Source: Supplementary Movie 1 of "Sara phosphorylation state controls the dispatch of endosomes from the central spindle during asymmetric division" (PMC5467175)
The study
The authors film sensory organ precursor (SOP) cells in the notum of living Drosophila pupae. Each SOP divides into two different daughters, pIIa and pIIb. The study follows endosomes carrying the protein Sara through this division, using automatic 3D tracking.

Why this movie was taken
It illustrates the tracking method on one SOP, the cell of Fig. 1a, which shows it in metaphase. GFP-Sara, overexpressed with UAS/Gal4, is in grey levels and labels Sara endosomes. The red line is the limit of the cortical Pon crescent (mRFP-Pon) as detected by the algorithm; it forecasts the pIIa/pIIb interface. The movie does not label which side is which. Coloured lines are tracks of a few representative endosomes; the small coloured circles are presumably their detected positions. Single panel, spinning-disc confocal; the methods describe maximum-intensity z-projections, with stacks every 10, 12 or 20 s (which applies here is not stated). No clock or scale bar; about half of the frames are repeats.

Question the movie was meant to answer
How do individual Sara endosomes move, and where are they relative to the red line, as the SOP divides?

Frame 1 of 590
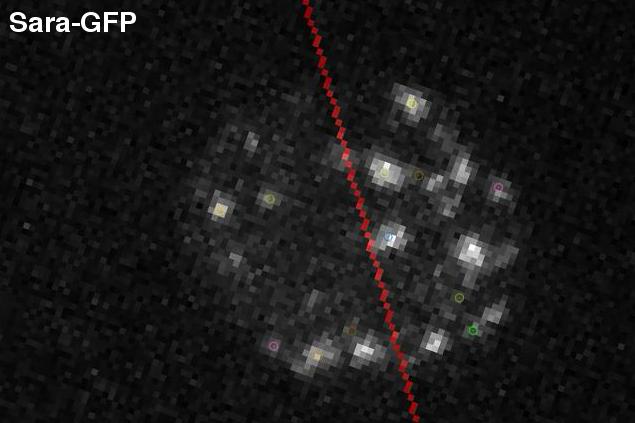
A sensory organ precursor (SOP) is preparing to divide into two daughters with different fates, pIIa and pIIb, and its Sara endosomes are still spread over both prospective halves. Sara is an adaptor protein on early endosomes. From earlier work, these endosomes carry internalised Notch and Delta, gather on the central spindle in anaphase through the kinesin Klp98A, and go mostly to pIIa, biasing Notch signalling between the sisters. Pon, an adaptor for the Notch inhibitor Numb, forms a cortical crescent on the future pIIb side, so the crescent's limit forecasts where the daughters will meet. Tracking individual endosomes against that limit tests when and how they become polarised.

GFP-Sara puncta fill one rounded territory with no furrow or central cluster, which fits a cell before anaphase, probably near metaphase, though neither spindle nor chromosomes are labelled. Many endosomes lie toward the periphery, and the interior on one side of the limit is sparse, perhaps because the spindle and chromosomes exclude them. More bright puncta lie on one side, but the sides are unidentified and a single projected moment cannot show directed sorting. Endosomes differ widely in brightness, probably reflecting size, Sara load or clustering, and overexpression may exaggerate this.

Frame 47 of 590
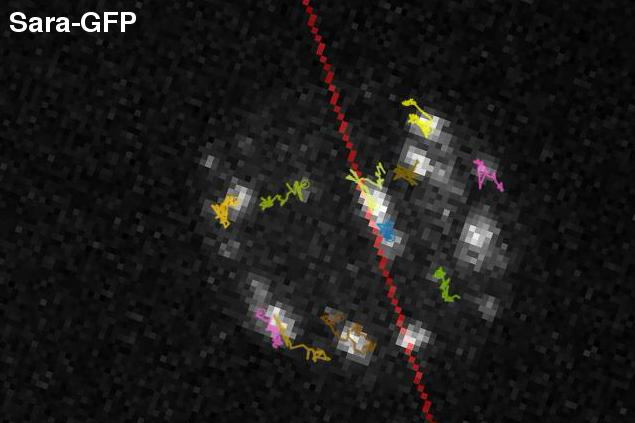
The SOP's Sara endosomes are still mobile but not yet being sorted. Most tracked endosomes retrace their steps within small, tangled paths, which suggests confined or tethered jostling, or short back-and-forth motor pulls in a crowded mitotic cytoplasm. A few travel further. One near the cortex on the endosome-rich side shifts early, lingers, then makes a longer, straighter move along the periphery before its track ends. That is probably a brief microtubule-motor run, though a tracking mislink could look similar. On the other side, one endosome creeps inward toward the Pon limit while another slides along the periphery away from it, so there is no common direction.

One bright endosome reaches the limit, then moves along it to lie beside a neighbour that has barely moved. This could be the first gathering at the division plane, but two endosomes could also meet by chance or overlap in projection. With many others still peripheral and no furrow, the cell still looks pre-anaphase.

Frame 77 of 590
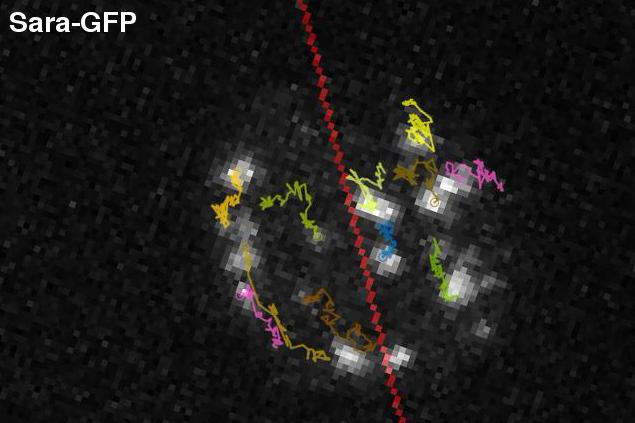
The SOP still shows no clear sorting of its Sara endosomes, and the candidate gathering at the division plane now looks weaker. The two neighbours near the Pon limit end slightly farther apart. Their changing side is largely due to the detected limit shifting back and forth, which may reflect cortical or spindle rocking, or detection error, so a crossing here need not mean transport between the prospective halves.

On the endosome-poorer side, several peripheral endosomes travel along the cortex in the same rotational sense, one making a long, fast move late in the interval. Across the limit, a large bright endosome also shifts that way. Slight rotation of the cell or its contents could contribute, but the unequal distances suggest that some endosomes also move independently, probably in motor-driven runs.

Two other endosomes move inward from opposite sides, one approaching the limit and the other joining a bright neighbour. Central spindle recruitment could begin like this, but most endosomes remain dispersed and no furrow is evident.

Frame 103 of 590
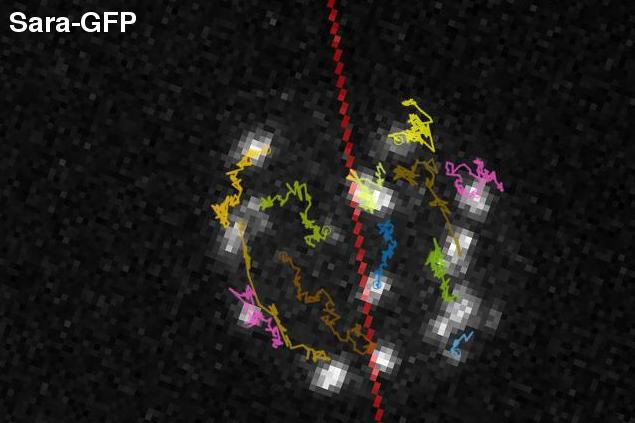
The SOP, or at least its cortex and the endosomes beneath it, probably turned slightly in this interval, so slow shared drift should not be read as sorting. The detected Pon limit tilts by several degrees, and many peripheral Sara endosomes on both sides shift in the same rotational sense by roughly matching amounts. This strengthens the earlier suggestion of rotation, perhaps as the spindle and Pon crescent adjust their alignment. However, the limit changes in one step while the endosomes drift gradually, so its detection may lag or jitter.

Some movement is independent. After lingering, one endosome on the richer side makes a rapid, fairly straight run along the periphery, much farther than rotation explains, probably motor-driven along a microtubule. Others move against the turn. Near the middle, one endosome slides along the limit, one edges toward it, and a fainter one moves away. With no shared inward movement, central cluster or furrow, the cell still looks pre-anaphase.

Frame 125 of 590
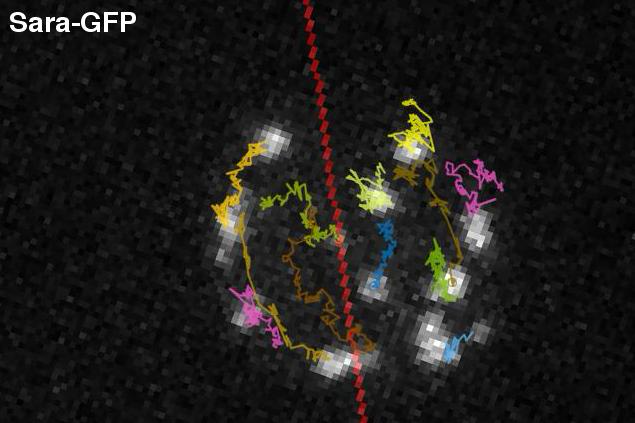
The SOP is still pre-anaphase as far as the Sara endosomes show: a few come together locally, but there is no central cluster or furrow. A faint interior endosome on the sparser side creeps to the Pon limit, but the limit shifts toward it as well, and two neighbours across the limit hardly move, so this is weak evidence of recruitment to the division plane. Another faint endosome wanders inward, then abruptly covers a long step to lie near its path, either a brief motor run or a tracking mislink.

Many peripheral endosomes again slip round in the same sense, but a pair on the sparser flank does not. The limit swings partly upright, then tilts back against this drift. That weakens my earlier whole-cell rotation reading: detection jitter plus cytoplasmic or motor-driven movement fits as well. Two bright peripheral endosomes straddling the limit become nearly contiguous, through clustering, chance contact or overlap in projection.

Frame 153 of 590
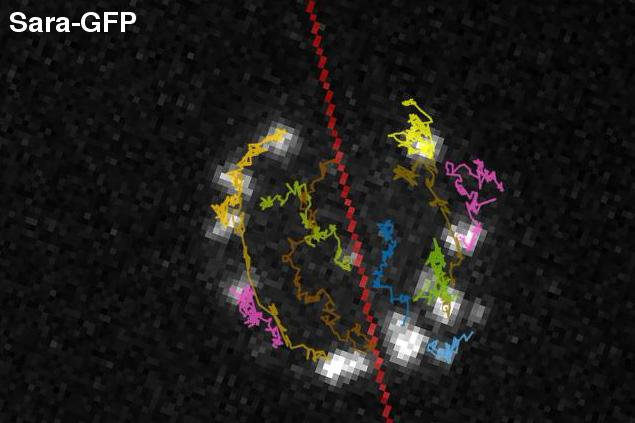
The SOP's Sara endosomes are regrouping locally, still without converging on a central spindle. On the richer side, a large bright endosome or cluster slides along the periphery toward the Pon limit. A smaller interior endosome first steps away from the limit toward two bright neighbours, lingers, then makes a quick late move to the cluster. That fits a short motor run followed by contact or tethering, although a mislink in this crowded patch is possible. Another endosome in that half fades and its track ends, most simply because it left the imaged depth.

On the sparser side, one faint endosome follows the limit and another climbs to reach it elsewhere, so nothing marks a common collecting point. The bright peripheral pair no longer straddles the limit, mainly because the limit moved past it. Many peripheral endosomes keep circling in the same sense while the limit tilts the opposite way, further weakening rigid whole-cell rotation. With no furrow, the SOP still looks pre-anaphase.

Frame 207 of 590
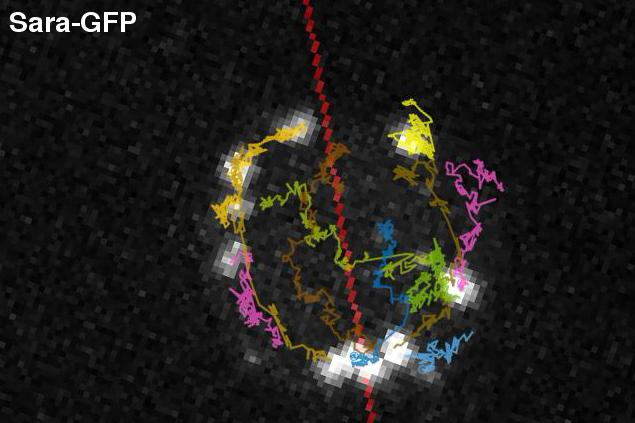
Sara endosomes are exchanging between the two prospective halves and clumping at the cell edge, but this still does not look like central spindle recruitment. The endosome that had just reached the large cluster keeps going along the periphery to the Pon limit, then jostles there beside the bright pair. Its earlier move was therefore probably part of a longer run, not capture by that cluster. The cluster and another peripheral endosome follow more gradually in the usual rotational sense, forming a nearly continuous bright patch across the limit. Contact, tethering or overlap in projection could produce this patch.

A faint interior endosome crosses from the sparser side. It makes a fast, nearly straight run well past the limit, then partly reverses and shuttles within the richer half. This suggests bidirectional motor transport, though a faint spot is easily mislinked. The limit shifts only modestly, so this crossing is more than detection jitter. With the interior sparse and no furrow, anaphase sorting is not evident.

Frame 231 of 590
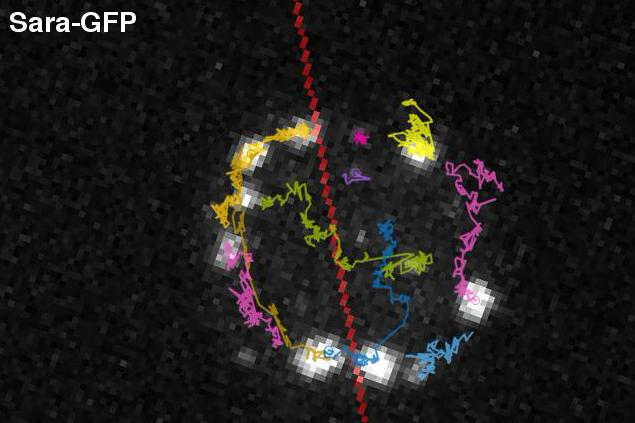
The SOP's Sara endosomes are still moving both ways between the prospective halves, with no net sorting. The endosome that ran along the periphery and paused at the Pon limit now continues past it, jostling first and then making a few quick late steps onto the sparser side. The limit shifts the same way, but by less, so this is probably real transport, opposite in direction to the earlier interior crossing.

The bright patch there resolves into two clusters, one on each side of the limit, so much of its continuity was probably chance contact or overlap rather than lasting tethering. Other peripheral endosomes keep drifting in the usual rotational sense, and one reaches the opposite end of the limit.

Inside the richer half, a few faint endosomes appear near the limit, two of them newly tracked and staying local. They could be the first arrivals at a forming central spindle, or dim endosomes entering detection range. Without a central cluster or furrow, anaphase is not evident.

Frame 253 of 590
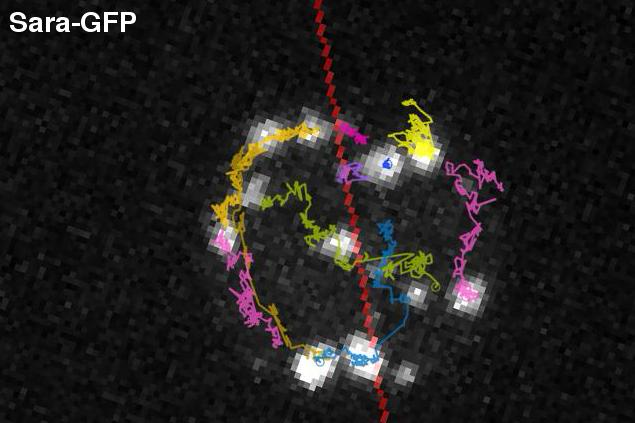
The SOP now has bright Sara endosomes in its formerly sparse interior, but most probably came into view rather than being carried in from the edge. At least three appear almost together: one beside the Pon limit near mid-cell, and two in the initially richer half, of which one is newly tracked and then barely moves. The peripheral endosomes remain and no inward paths lead to these spots, so the likeliest cause is vertical movement of endosomes or cell, or a change in sampled depth. The mid-cell one could be an early central spindle arrival, but it stays single over the next few time points.

The two faint endosomes newly tracked earlier now reach the limit, partly by moving and partly because the limit shifts toward them. The shuttling interior endosome instead heads outward. The large cluster at the cell edge changes side mainly through the limit's shift. Without a furrow or common convergence, anaphase sorting remains unproven.

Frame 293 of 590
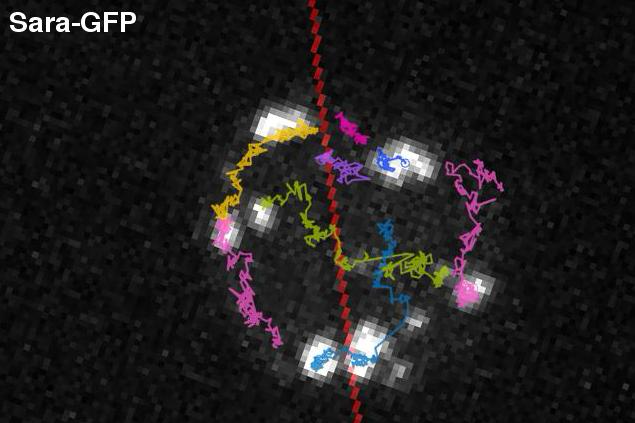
The SOP's Sara endosomes are pairing up near the cell edge, while the best candidate for an early central spindle arrival is lost. The mid-cell endosome beside the Pon limit dims steadily and ends up just inside the initially richer half before vanishing. The limit's shift the other way accounts for part of that change of side. It probably drifted out of the imaged depth, so it was not stably held at the division plane.

In the richer half, the newly tracked endosome and its bright neighbour close into one patch. One track ends and the other steps to the patch's middle, so the tracker may now detect the pair as one object. On the sparser side, two peripheral endosomes near the limit also become one patch. Clustering, fusion or overlap could each explain this.

The shuttling endosome lingers beside a peripheral one, and another interior endosome dims as it moves outward. With no convergence or furrow, anaphase sorting is still not evident.

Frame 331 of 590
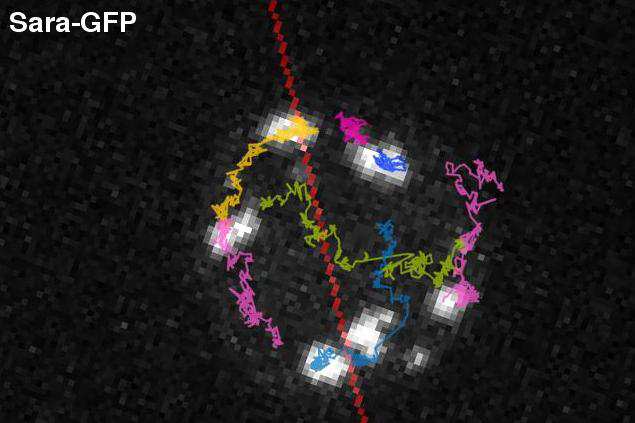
The SOP's Sara endosomes are consolidating into fewer patches, and several in the initially richer half shift modestly inward, the first such hint shared by more than one endosome. The recently paired patch stays together and edges toward the Pon limit, favouring physical association over chance overlap. A peripheral endosome jostles, then slips inward late in the interval. Near the limit's other end, a faint endosome joins a bright cluster as that cluster draws off the edge. Early spindle recruitment is possible, but slight changes in cell shape or position could contribute.

Other endosomes disagree: on the sparser side, an interior endosome moves outward to meet a peripheral one. The shuttling endosome leaves the neighbour where it lingered, moves a short way along the periphery and fades, so that pause was not lasting capture. Another faint track near the limit ends.

The peripheral patch now straddling the limit got there partly by its own small move and partly by a late tilt of the limit. With mid-cell still empty and no furrow, anaphase is not evident.

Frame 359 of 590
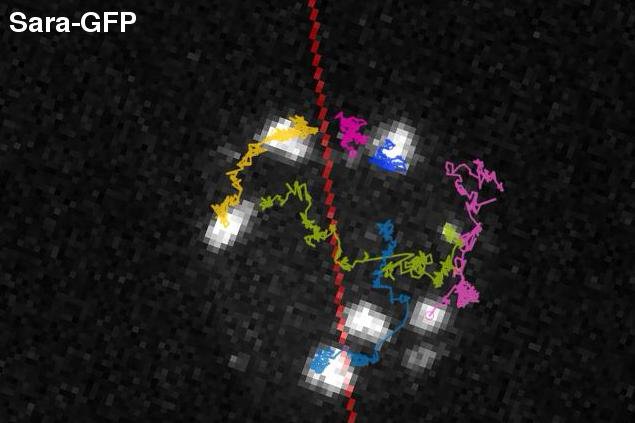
The SOP's Sara endosomes remain in a few peripheral patches, and the inward shift in the initially richer half is not holding as a common movement. The paired patch there moves back outward after mid-interval and turns end over end while staying bright and compact. This fits two linked endosomes reorienting, though fusion or overlap is still possible. The peripheral endosome that had begun to slip in continues, with its clearest step coming late. Near one end of the Pon limit, the cluster briefly separates from its faint companion, rejoins it and edges inward, so their attachment looks loose and reversible.

The shuttling endosome reappears close to where it faded and stays, so it probably moved through the imaged depth rather than being lost. The limit swings more upright in one step, leaving one peripheral patch on the sparser side and another straddling the limit; little of this is transport. With mid-cell empty and no furrow, central spindle recruitment is still not evident.

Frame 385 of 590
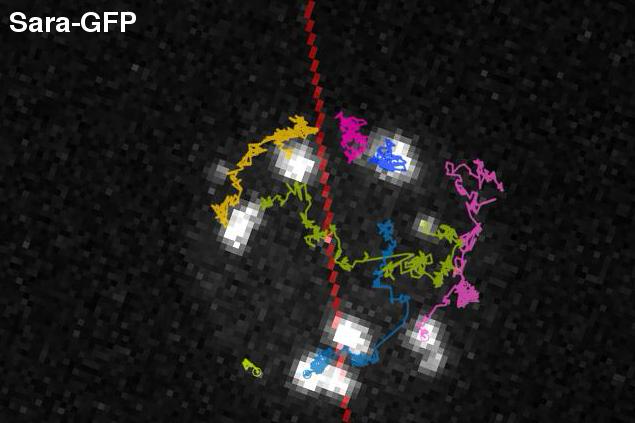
The SOP's Sara endosomes now show their broadest inward shift so far, with participants in both prospective halves. On the sparser side, the cluster near the Pon limit draws steadily away from the edge, and the patch lower along that flank edges inward. Across the limit, the shuttling endosome takes a late inward step toward mid-cell, and the paired patch moves up to the limit. The limit itself shifts only slightly, and away from that patch, so this approach is real movement. Early capture on a forming central spindle is plausible. Slight cell drift may contribute, but not to inward moves from opposite flanks.

Other endosomes do not join in. The peripheral patch straddling the limit resolves into two bodies that separate and touch again, so it was not one fused endosome. Farther into the richer half, two endosomes become contiguous near the edge. The faint, newly tracked endosome on the sparser side moves only a little. With mid-cell still empty and no furrow, anaphase remains unproven.

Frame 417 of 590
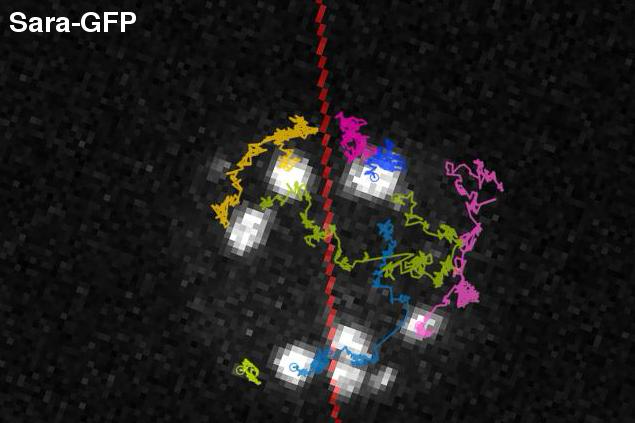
The SOP's Sara endosomes keep regrouping near the Pon limit, but the broad inward shift is only partly sustained. At one end of the limit, the large cluster on the initially richer side first moves toward the limit, then inward, while the cluster facing it also slips inward late. This could be early spindle recruitment, but both stay well short of mid-cell. The shuttling endosome drops its inward course and moves to that richer-side cluster, fading beside it. Contact, fusion or loss from the imaged depth could all explain this.

At the other end, the formerly paired patch merely holds its place beside the limit. The two neighbouring bodies part, leaving one on each side, partly because the limit swings more upright. Farther along, the two recently contiguous endosomes separate, and the fainter one travels along the periphery toward this group, so that contact was transient. With mid-cell empty and no furrow, anaphase is still not evident.

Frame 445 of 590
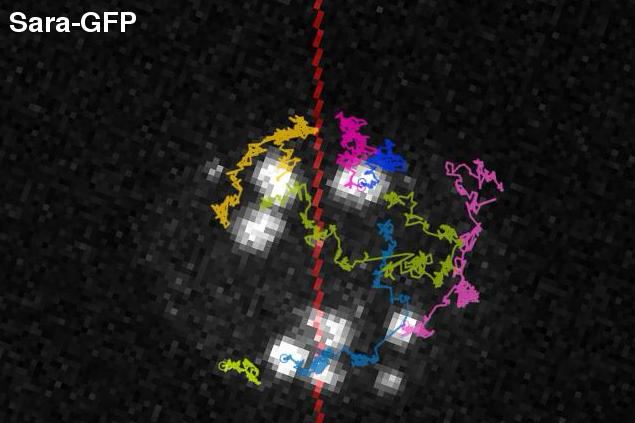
The SOP probably enters anaphase in this interval: the cell starts to lengthen while its Sara endosomes gather into groups flanking the two ends of the Pon limit. Diffuse GFP-Sara fills the cytoplasm and marks the cell's outline, which stays rounded at first and then, from roughly frame 430, extends to about 7% longer than at the start of the interval. Nearly all of the extension comes from the pole of the initially sparser side. The background level does not change, so this is not a display effect, and it fits spindle elongation pushing the poles apart, although the spindle is unlabelled.

On that side, the lower-flank patch moves inward until it nearly touches the cluster near the limit, against the shared shift, so this is real convergence, probably motor-driven or through shared microtubules. Across the limit, a faint endosome makes a late step into the large cluster, another loose, reversible contact. At the other end, the formerly paired patch becomes dimmer and broader and straddles the limit, mostly because patch, limit and cell middle shift together as the one pole extends. Mid-cell is still empty and no furrow is visible, so early recruitment toward a central spindle is only suggested.

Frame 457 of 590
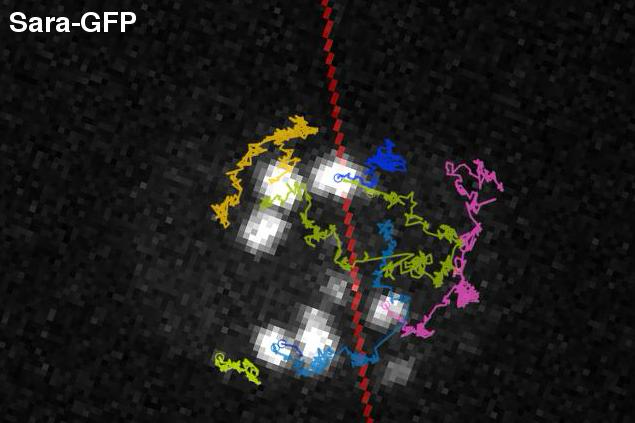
The SOP is elongating in what is probably early anaphase, and its Sara endosomes converge on mid-cell. The outline drawn by diffuse GFP-Sara lengthens by a further 6% or so, again mainly at the pole of the initially sparser half. Near one end of the Pon limit, the large cluster on the initially richer side moves toward mid-cell while the cluster facing it hardly moves as the cell middle shifts toward it, so the gap between them closes markedly. One-sided elongation or drift alone would not close this gap; motor transport onto early central spindle microtubules is plausible. Within the large cluster one track ends, perhaps because crowded endosomes can no longer be resolved.

The cluster comes to straddle the limit only partly by its own movement. The limit jumps toward the richer half in one step, while the cell middle drifts the other way, so the jump is probably a detection error. It also leaves the patches at the other end on the sparser side, which is not directed sorting. There, a peripheral endosome in the richer half steps inward, and a faint endosome emerges near the limit and advances toward mid-cell, a candidate early arrival, though it could have risen into the imaged depth. No furrow or compact central cluster is visible yet.

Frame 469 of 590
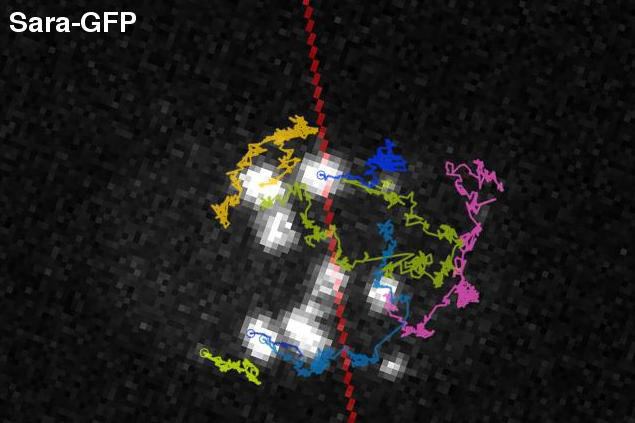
The SOP keeps elongating, now about a quarter longer than before anaphase began, while its Sara endosomes begin to line up across mid-cell, the strongest sign yet of recruitment toward a central spindle. The faint candidate early arrival persists and brightens, and late in the interval dimmer material links it to the large cluster near the cell edge, forming a nearly continuous file toward mid-cell. Endosomes peeling off that cluster along microtubules would explain this, though others rising into the imaged depth could too. The candidate reaches the Pon limit mainly because the limit shifts toward it.

Much other movement is shared. The pole of the initially sparser side advances far more than the opposite pole, so the cell middle shifts that way and carries several clusters with it. Against that shift, the lower-flank endosome on the sparser side steps inward. In the initially richer half, one patch advances toward mid-cell height without coming closer to the division plane. The limit still lies well to the richer side of the cell's middle, so the large share of endosomes now on the sparser side of it is not yet evidence of sorting. Elongation without a clear furrow fits mid-anaphase.

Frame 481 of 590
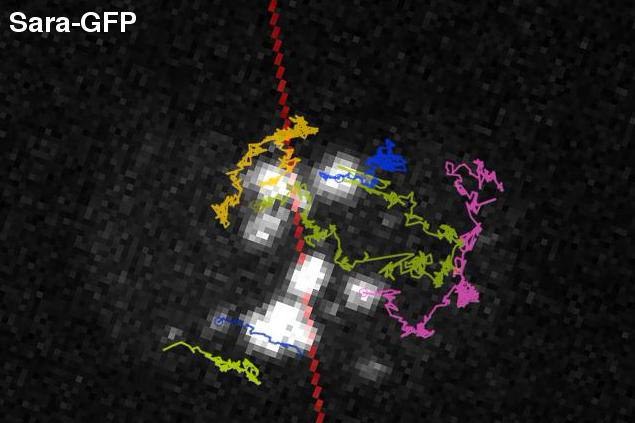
The SOP elongates quickly, to about a third longer than before anaphase, and its Sara endosomes consolidate at mid-cell as expected for a central spindle population. The candidate arrival brightens into a compact body, while its link to the large edge cluster weakens and returns, so the file is probably separate endosomes in loose contact. That cluster merges with its outer neighbour into one bright mass, by clustering, fusion or overlap. In the initially richer half, one endosome moves toward mid-cell.

The Pon limit changes little until a late sideways jump that brings it back onto the cell's middle, across the mass. This mainly corrects the earlier offset, so the endosomes that change side with it have not been sorted. The formerly straddling cluster also moves into the richer half itself.

Two dim tracked endosomes move outward into the initially sparser half, one of them emerging from beside the mass as a visible spot. Elongation carries cytoplasm the same way, but they go somewhat farther than that stretch would take them, so at least part is probably motor transport. A mislink where the mass forms remains possible. Constriction is not yet clear.

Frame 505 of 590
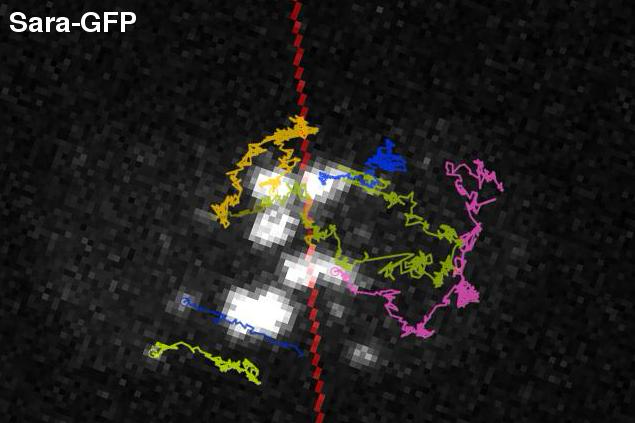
The SOP is in anaphase, now about half as long again as before it began to elongate and starting to narrow at its middle, with Sara endosomes held at the division plane. The large mass separates from the compact body beside it. Its shift toward the initially sparser half matches the shift of the cell's middle as that pole advances, so it is not departing; it keeps its place near mid-cell. From the richer half, one endosome moves steadily inward and joins the compact body, making a patch across the limit. At the other end, facing clusters draw closer. These fit motor-driven capture on a central spindle.

Exits remain few. One dim tracked endosome pulls clear of the mass and moves into the sparser half slightly farther than elongation would carry it. The other leaver almost stops, so the retreating pole leaves it behind. A third, faint track also extends that way. Untracked faint endosomes become visible near the pole of the richer half and stay there, but no path from the central spindle is seen, so they may have entered the imaged depth. The balance of departures is therefore not yet clear.

The cell is only slightly narrower at mid-cell than in either half, an early furrow.

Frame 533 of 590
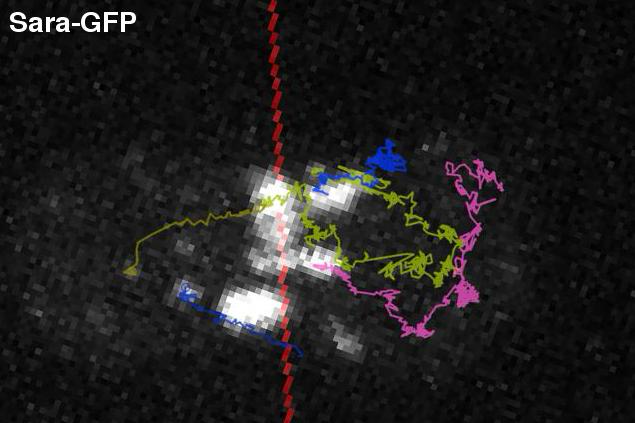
The SOP is now furrowing around an anaphase central spindle population: its Sara endosomes form a band across mid-cell while a few leave for the initially sparser half. Diffuse GFP-Sara shows a two-lobed cell, clearly narrower at the waist, with elongation slowing near 55% above the starting length. Bodies near the Pon limit link into a nearly continuous file from the upper cluster to the inner patch, centred close to the cell's middle before the limit swings onto it. At the end of the interval, limit and waist agree, so Pon does forecast the interface here. The inner patch then loosens.

The third faint endosome makes the clearest exit. It creeps outward, covers a long step in a very short time, then turns, far faster than elongation, as expected for motor transport along microtubules. An earlier leaver stalls and jitters. The other's track ends, but a spot continues quickly outward from the same place, probably the same endosome.

No tracked exit enters the richer half, although the tracks shown are a selection and untracked faint endosomes lie near both poles. In earlier work, asymmetric central spindle microtubules bias Klp98A-driven exit toward pIIa, so the sparser half may be pIIa, though unlabelled. The large mass keeps its place by the division plane, and the limit swings back to touch it.

